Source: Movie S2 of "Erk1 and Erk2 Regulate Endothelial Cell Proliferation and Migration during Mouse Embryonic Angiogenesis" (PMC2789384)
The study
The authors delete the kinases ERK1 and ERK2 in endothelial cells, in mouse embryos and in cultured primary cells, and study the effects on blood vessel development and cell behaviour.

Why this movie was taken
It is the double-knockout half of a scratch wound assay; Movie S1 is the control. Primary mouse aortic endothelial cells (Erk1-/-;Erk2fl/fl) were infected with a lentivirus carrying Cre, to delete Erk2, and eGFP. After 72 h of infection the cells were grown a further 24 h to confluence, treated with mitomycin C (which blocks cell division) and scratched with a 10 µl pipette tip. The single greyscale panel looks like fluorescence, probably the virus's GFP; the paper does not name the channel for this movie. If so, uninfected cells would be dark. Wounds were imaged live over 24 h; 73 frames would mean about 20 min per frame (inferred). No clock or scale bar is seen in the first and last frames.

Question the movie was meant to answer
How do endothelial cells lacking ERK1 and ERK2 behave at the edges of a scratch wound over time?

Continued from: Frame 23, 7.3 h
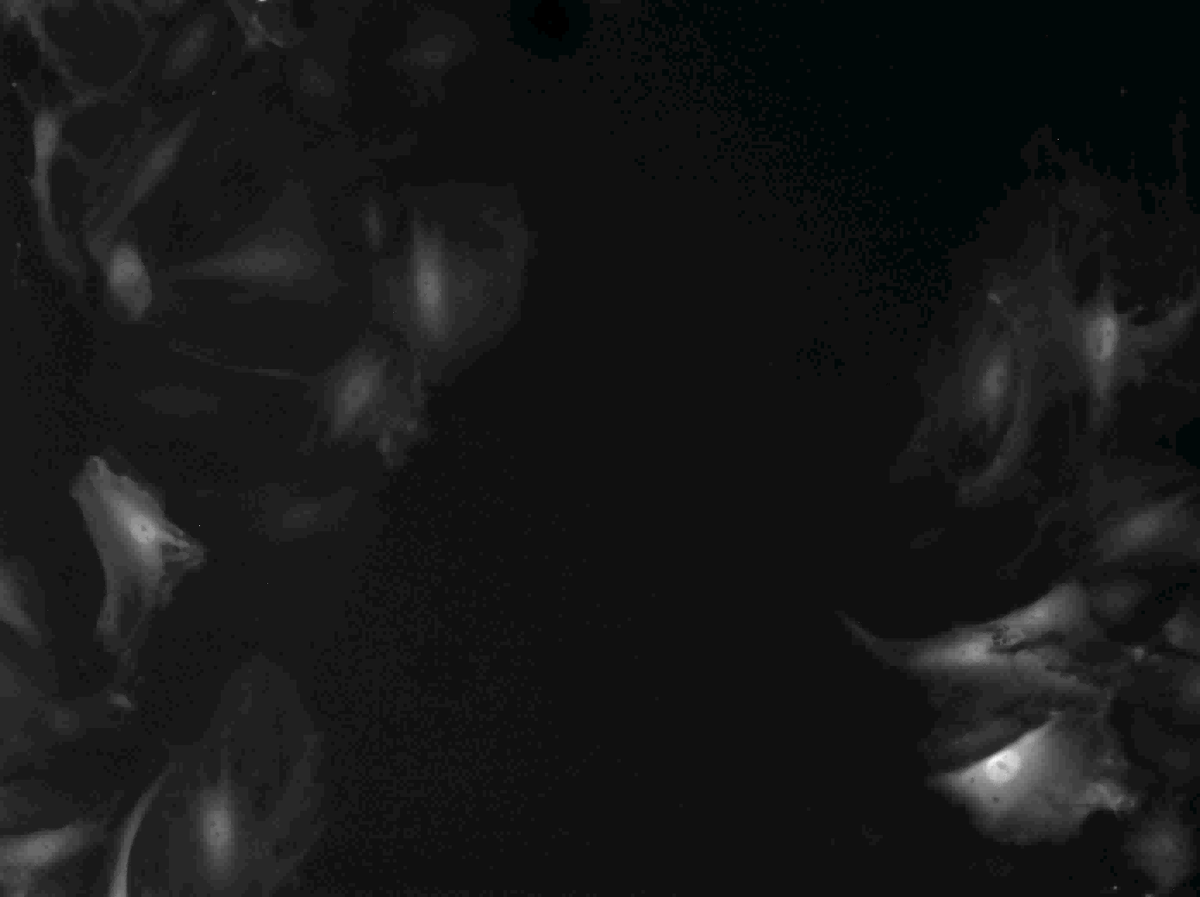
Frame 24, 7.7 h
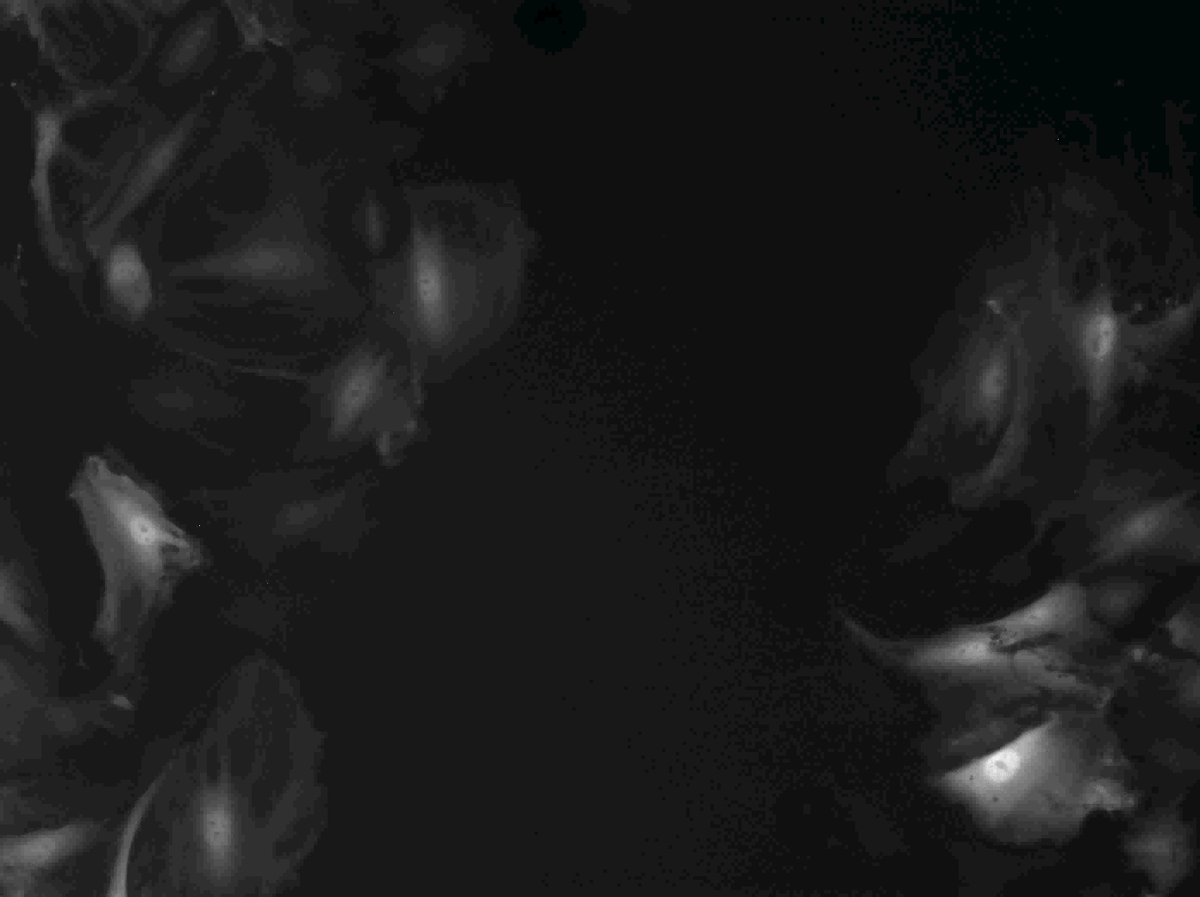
The edge cells hold their positions over these 20 minutes: nuclei on both margins, the tip of the tapering process and the straight edge of the cell that released its rear are all where they were. No labelled cell enters the gap, and the slight brightening there is background.

The brighter frame shows more of how these cells are built. The broad, flat cell behind one margin carries long, fine striations past its nucleus, and the large cell low on that margin has similar lines in its skirt. Actin bundles displacing cytoplasmic GFP could produce them, as could folds in thin cytoplasm. If they are stress fibres, these cells are well spread and under tension, anchored rather than polarised for movement. Slow adhesion turnover without ERK1/2 is one possible reason, but adhesions are not labelled here.

The jagged cleft in the cell with the tapering process persists, so it is not a passing focus effect.

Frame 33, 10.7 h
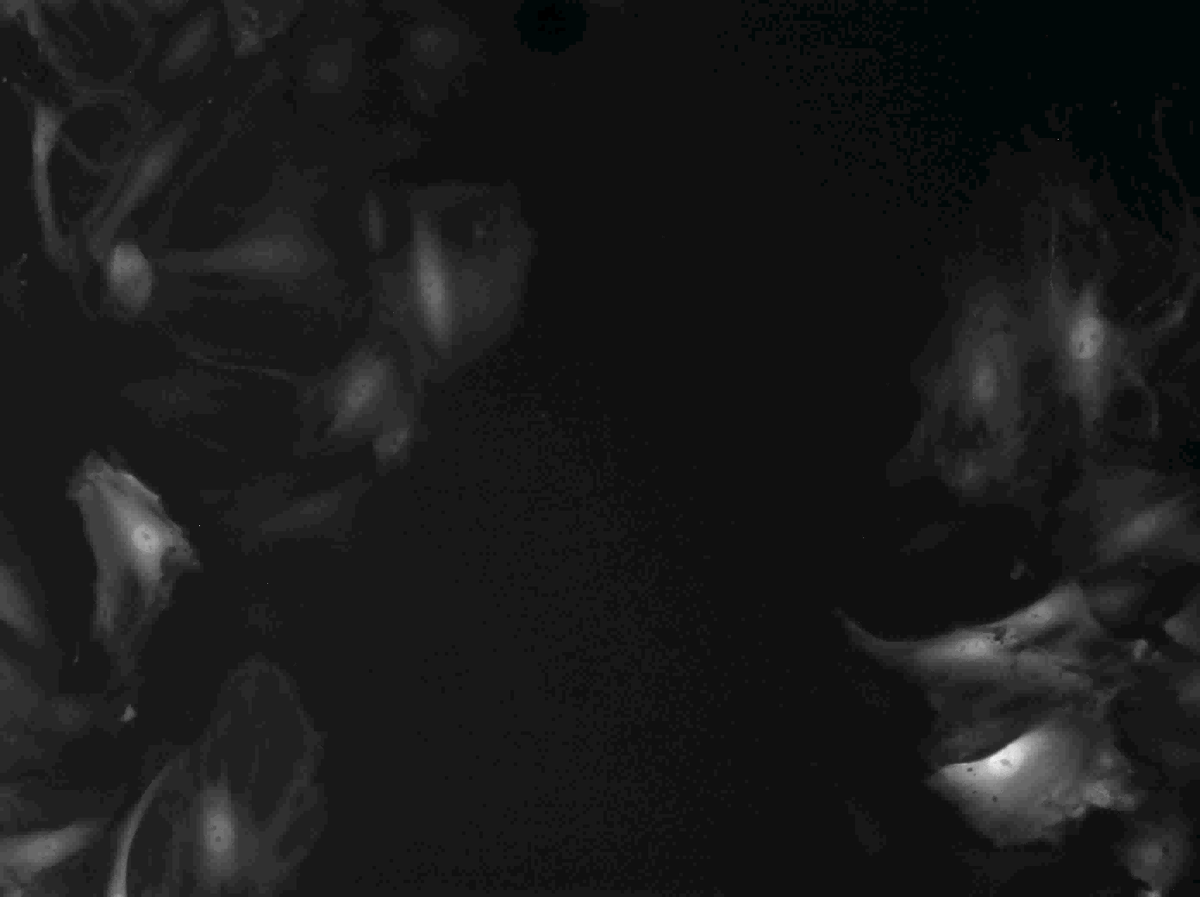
The second-row cell behind the upper margin goes on retracting its rear. Its trailing arm, broad at 7.7 h, thins to curved threads by 10.7 h, while its nucleus drifts steadily toward the wound by roughly half its own width. The steadiness of the drift suggests real movement, probably actomyosin pulling the body forward as rear adhesions weaken. The faint sheet ahead of it also creeps a fraction of a nuclear width further into the gap, so this part of the margin shows weak but genuine front-to-rear coordination.

The edge cells mainly redistribute cytoplasm. In front of that cell, the curved band beside a neighbour's nucleus breaks up by about 10 h into a mottled sheet with dark pockets, perhaps as a fold relaxes, and that nucleus too edges toward the wound. The jagged cleft in the cell with the tapering process partly fills in, favouring thinned cytoplasm or vacuoles for much of it. The cell that released its rear bows its straight edge inward again, so tension there probably persists or returns.

The process tip holds. Nearly eleven hours in, the gap has narrowed only along the upper stretch of this margin and is otherwise as wide as at the start.

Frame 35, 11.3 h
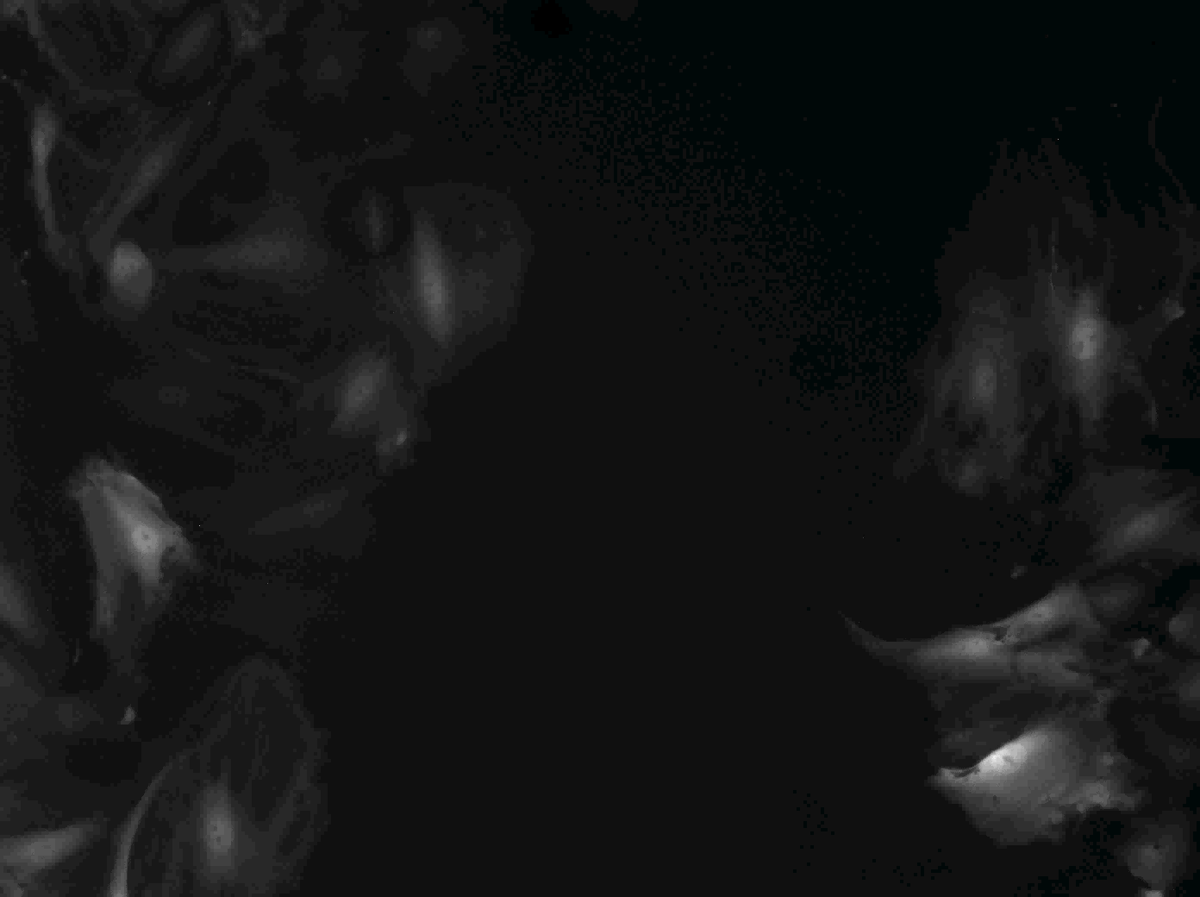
The cell that released its rear keeps pulling its wound-side edge inward while its corner stays put. The bow deepens by 11.0 h, and by 11.3 h dark slits split the cytoplasm between edge and corner, leaving thin strands that still reach the corner. Small dark pockets that lay just behind the edge at 10.7 h are no longer separate there, so some may have merged into the slits as the sheet thinned. Actomyosin tension against a persistent corner adhesion is the likely cause. This is the same place where a slit opened and closed earlier, so the cell seems to cycle between thinning and refilling this margin without extending it.

Its neighbour's process holds its tip, and the second-row nucleus that had been drifting shows no clear further movement in these 40 minutes. Its trailing threads look fainter, but the final frame is dimmer overall, so further retraction is uncertain. Neither margin enters the gap.

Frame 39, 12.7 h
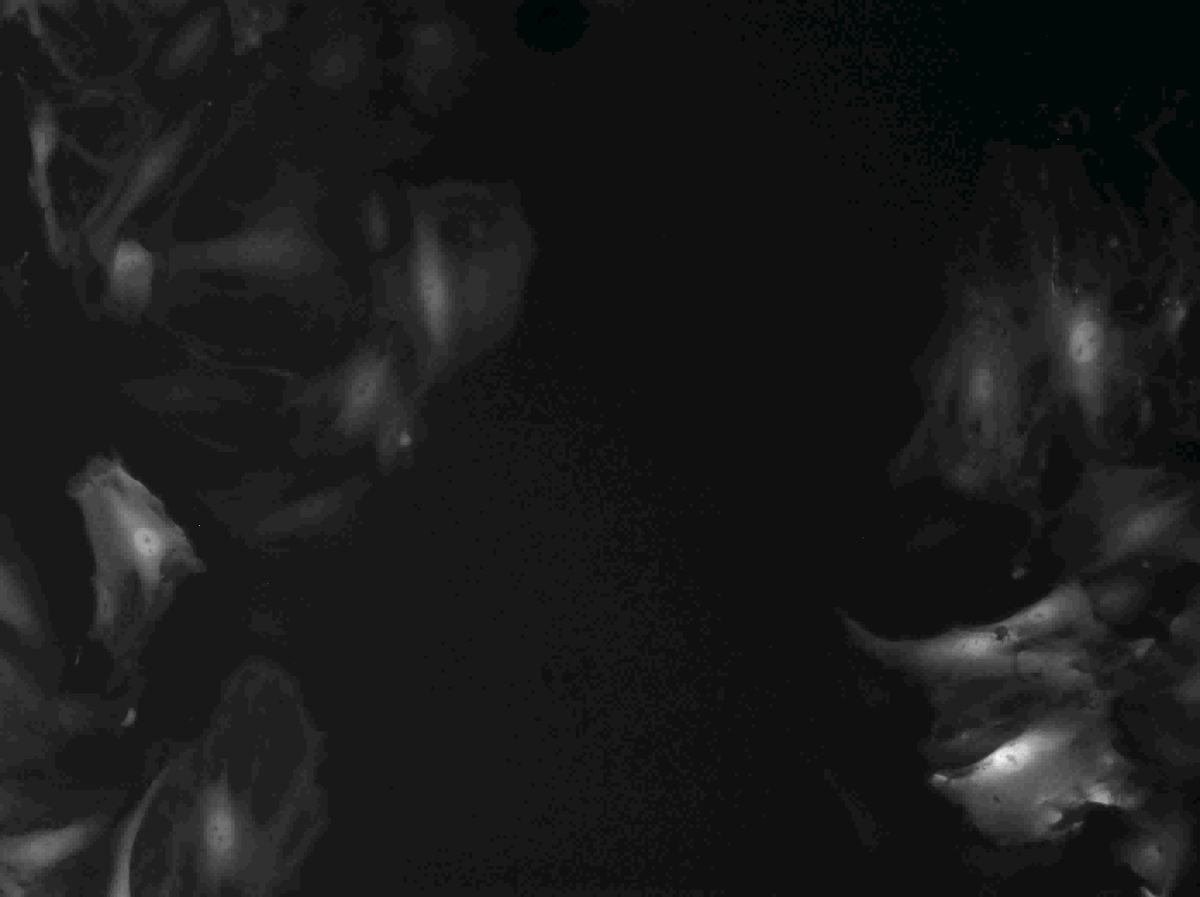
The cell that released its rear goes on contracting at both ends while its wound-side corner stays attached. Cytoplasm gathers into a bright knob at that corner by 11.7 h. The slits behind it then lose their separate outlines, leaving a narrow arm to the body by 12.7 h. The rim strands probably broke or retracted, although some refilling is possible. At its trailing border a jagged dark cleft opens beside a bright, thickened ridge, suggesting renewed actomyosin contraction as adhesions let go. The nucleus gains no clear ground.

The trailing threads of the second-row cell now look more broken and beaded, which fits retraction fibres left behind, but its nucleus stays put, so its earlier drift has stalled.

A very faint patch beyond the tapering process, and another ahead of the contracting cell in the last frame, may be weakly expressing cells or thin lamellae. Background brightening may be revealing them, so they do not establish entry into the gap. The sheet high on this margin holds the ground it gained earlier, and no labelled margin clearly advances between 11.3 and 12.7 h.

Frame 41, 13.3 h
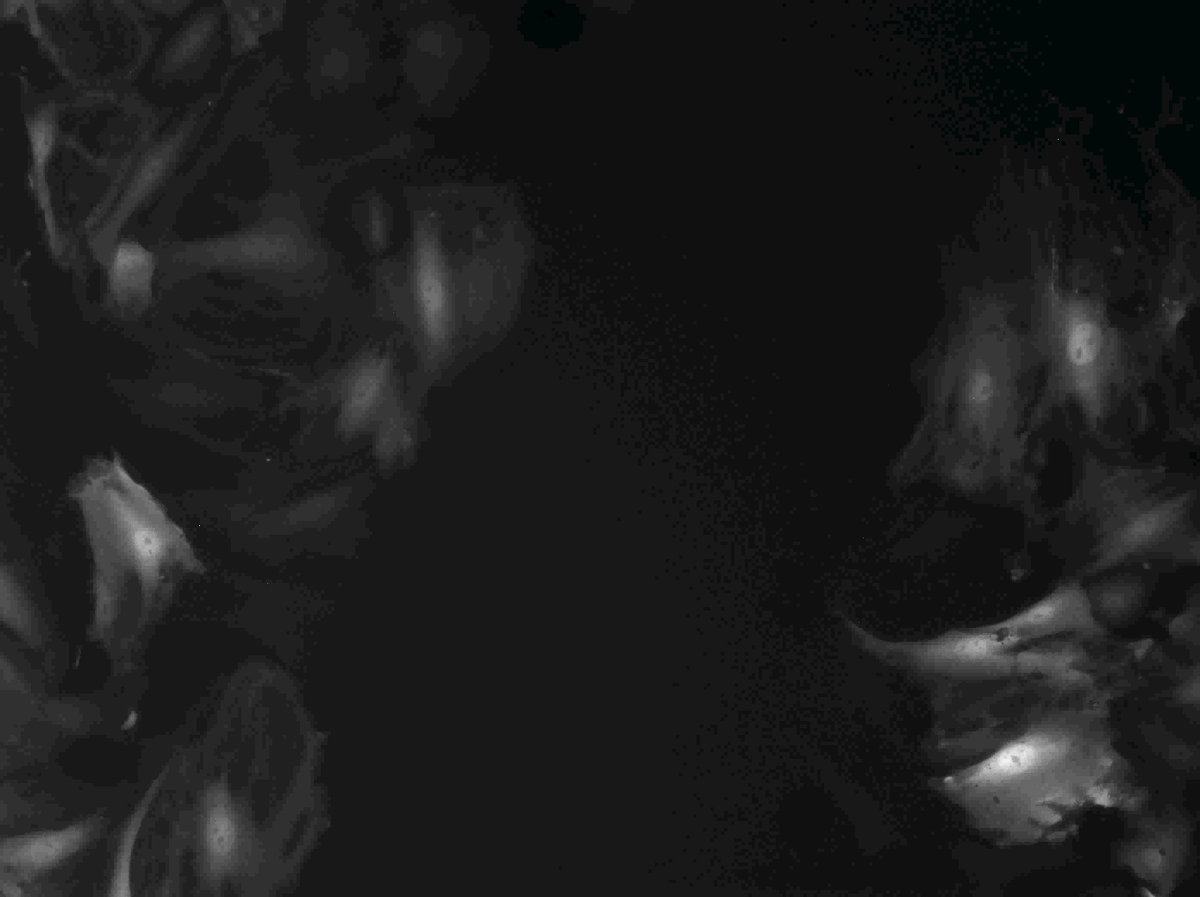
The cell that released its rear now begins to lose ground at its wound-side corner, so its contraction pulls it slightly backward. The bright knob at the corner breaks up around small dark pockets by 13.0 h. By 13.3 h it is smaller and sits closer to the body, with only a faint remnant where it was. The nucleus shifts marginally away from the gap while the neighbouring process keeps its tip, which argues against stage drift. The corner adhesion that held through earlier cycles is probably peeling or partly releasing under actomyosin tension. At the trailing border, the thick ridge breaks into a ragged fringe as the cleft widens, so both ends are giving way without a new leading edge forming.

Across the wound, a bright tip on one edge cell fades into diffuse cytoplasm by 13.3 h, perhaps a ruffle or bleb subsiding, though focus could contribute. The gap remains open, and the faint patches reported ahead of the margin are still no clearer as cells.

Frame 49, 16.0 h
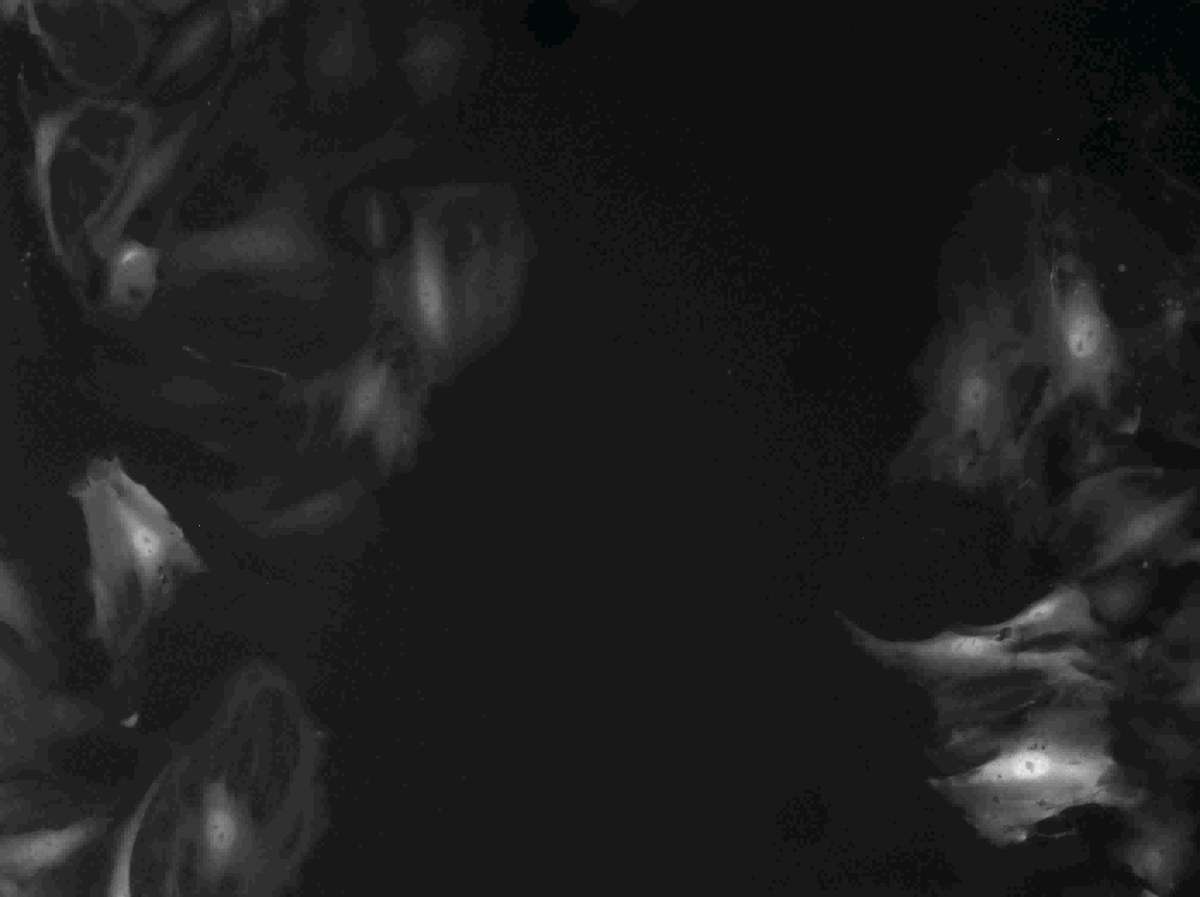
The cell that released its rear now re-spreads, but it shifts its body away from the wound rather than into it. Its nucleus drifts back in small, same-direction steps, totalling about half its own width by 16.0 h, and ends as a rounder disc. At the trailing border, the ragged fringe smooths into a pointed flank and a concave rim strung between corners. New adhesions there, with actomyosin pulling between them, probably favour the rear. The wound-side corner reaches its old point again by 13.7 h and stays, so the earlier loss of ground was brief, with the corner still anchored or quickly re-extended. This cell can protrude and contract, but does not direct that activity toward the gap.

Farther along this margin, dark clefts open between two edge cells, suggesting local thinning or weakened contact. The thin sheet spanning these cells fills out and creeps slightly further into the wound, by well under a nuclear width, so its spreading is nearly spent. The faint patch beside the tapering process stays put before the dimmer last frame, so it is more likely a stationary, weakly expressing cell than an invader. The process tip and the opposite margin hold.

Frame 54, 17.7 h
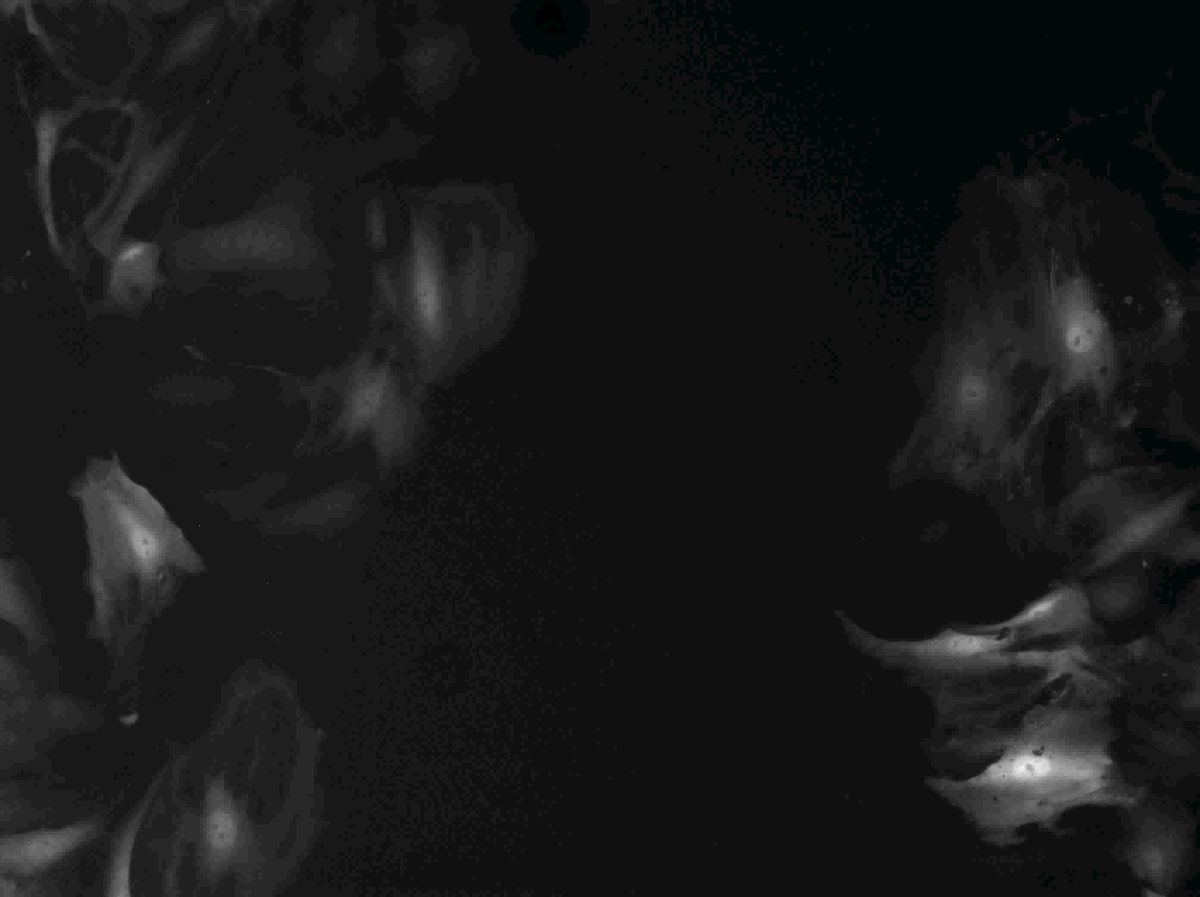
The cytoplasm between the two brightest edge cells now gives way. A thin dark line, already present at 16.0 h in the sheet joining the cell with the tapering process to the cell that released its rear, lengthens by 16.3 h and opens into a jagged cleft by 16.7 h. The cleft widens by 17.0 h, with bright flecks along its rim, and persists to 17.7 h. Opening within about 40 minutes after hours of slow thinning suggests tension, probably actomyosin pulling against fixed adhesions, tore or peeled back thin cytoplasm. Loosening of an overlapping cell contact could look the same, since junctions are unlabelled.

The cell that released its rear also loses the thin strand bridging its trailing concavity, leaving a serrated border by 17.7 h, so that rim probably snapped or retracted. Its nucleus stays put, so the backward drift has stalled, and its wound-side corner holds.

The faint oval patch above the process stays in place as brightness varies, again favouring a stationary, weakly labelled cell. Nearly 18 hours in, local contraction in these two cells still yields no advance into the gap.

